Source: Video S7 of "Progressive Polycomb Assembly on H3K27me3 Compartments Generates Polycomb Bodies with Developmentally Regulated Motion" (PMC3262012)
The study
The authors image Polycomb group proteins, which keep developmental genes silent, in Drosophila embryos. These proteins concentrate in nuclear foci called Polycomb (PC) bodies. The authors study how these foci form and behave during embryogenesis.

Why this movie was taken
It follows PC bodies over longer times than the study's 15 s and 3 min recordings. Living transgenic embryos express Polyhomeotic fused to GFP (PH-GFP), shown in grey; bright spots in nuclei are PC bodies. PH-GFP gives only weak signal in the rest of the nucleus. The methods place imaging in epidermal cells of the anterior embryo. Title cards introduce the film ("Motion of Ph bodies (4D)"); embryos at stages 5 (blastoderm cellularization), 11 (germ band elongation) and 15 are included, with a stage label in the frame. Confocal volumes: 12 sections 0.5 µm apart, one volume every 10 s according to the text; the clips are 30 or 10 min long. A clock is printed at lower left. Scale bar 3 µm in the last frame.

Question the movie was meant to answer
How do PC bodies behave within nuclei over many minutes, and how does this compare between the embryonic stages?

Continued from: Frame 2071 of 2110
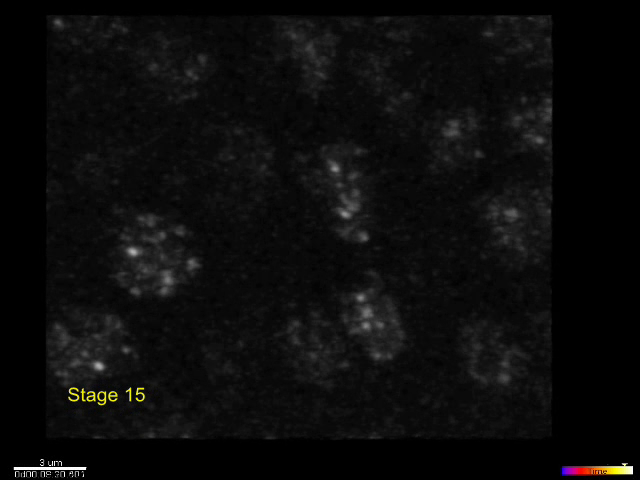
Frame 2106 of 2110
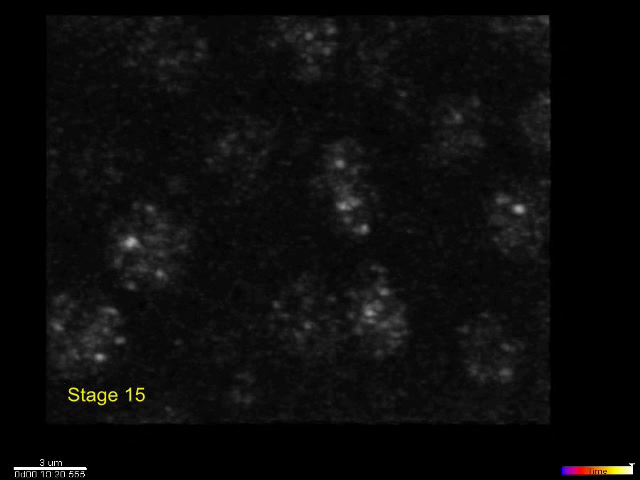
Over this last minute of the movie, the stage 15 epidermal nuclei mostly hold their main PC bodies in place while weaker foci come and go. The roundest nucleus keeps its brightest body on the same side, so the quarter turn noted earlier is not continuing. The central nucleus ends with its three main foci in the same order, despite dimming midway, with spacing changes of about 0.2 µm or less. This fits PRC1-bound loci jiggling on tethered chromatin.

The row of foci below the central nucleus blurs and re-forms as a different cluster, and near the field edge a central focus fades and a compact bright one returns. Both happen as the embryo lurches by nearly 1 µm and settles back within about half a minute, so a brief change of depth explains them better than PRC1 disassembly and reassembly.

Across the stages, PC bodies persist as a population in interphase, but their mobility falls. In this recording, neighbouring bodies shift relative to each other by a median of about 0.2 µm in 10 s, against about 0.3 µm at stage 11 and 0.4 µm at stage 5. Progressive tethering of silenced chromatin is the likely reason, although each figure comes from one embryo in projection. No lasting fusion is proven.

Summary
Polyhomeotic (PH), a PRC1 subunit, gathers on silenced chromatin to form PC bodies, so body motion should largely report chromatin motion plus movement of the whole nucleus. In the stage 5 blastoderm (30 and 10 min clips), nuclei held small or compound bodies over a PH haze. Clustered foci tightened and opened within tens of seconds to minutes, while larger bodies mostly kept their territories and the tissue carried nuclei several micrometres.

At stage 11, interphase bodies were compact and discrete, and nearby ones still approached and parted over 10 min, though less far per volume. Some cells lost their bodies between about 6 and 21 min, apparently in mitosis; small, smooth probable daughter nuclei appeared from about 17.5 min and had regained few foci by the end.

At stage 15, one nucleus kept its dominant body near the same end for nearly 30 min, and a second recording (about 10 min) showed mostly steady bodies and one that travelled round its nucleus. Tethered chromatin, nuclear rotation and deformation probably all contributed.

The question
PC bodies persist as a population through interphase at all three stages, mostly moving locally and reversibly; no lasting fusion is proven (stage 5: frames 476–771; stage 11: 1306–1446; stage 15: 1591–2106).

Their mobility falls with stage. In the close-up clips, neighbouring bodies shifted relative to each other by a median of about 0.4 µm per 10 s at stage 5, 0.3 µm at stage 11 and 0.2 µm at stage 15. Using neighbouring bodies cancels shared tissue drift. The companion PC-GFP movie ranks the stages in the same order, so this is unlikely to be peculiar to PH or to one embryo. Projection in depth, nuclear rotation, differing contrast and few embryos leave the absolute values uncertain, and the movie does not show what tightens the constraint. Three-dimensional tracking relative to each nucleus would settle the values.

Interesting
1. Bodies disappear and re-form around apparent mitosis at stage 11 (frames 776–1145). In other Drosophila cells only 0.4–2% of PC or PH stays chromatin-bound in metaphase (PMC3527277), so daughters must reload most PRC1, with chromatin marks perhaps preserving target identity. I am fairly sure of the loss, less sure of lineage. Imaging PH-GFP with a histone marker and a nuclear envelope marker would time release and reloading.

2. Compound bodies open into rods or pairs and close again (frames 476–771, 1149–1446), and a stage 15 body doubles repeatedly without leaving its place (frames 1681–1777). Linked loci or homologues may associate reversibly within a flexible cluster. Confidence is moderate, because rotation in depth could mimic it. Labelling two Polycomb targets, or both homologues, in live embryos with faster volumes would distinguish these.

3. In one stage 15 nucleus, the brightest body travels steadily about a quarter turn round the nucleus within about 3 min, then stays put (frames 1905–2106). The whole nucleus may have turned, perhaps through cytoskeletal forces. I am fairly confident it is one body, less so that the nucleus turned. Co-imaging a nuclear pore or heterochromatin landmark would test rotation; perturbing microtubules or actin would test its cause.

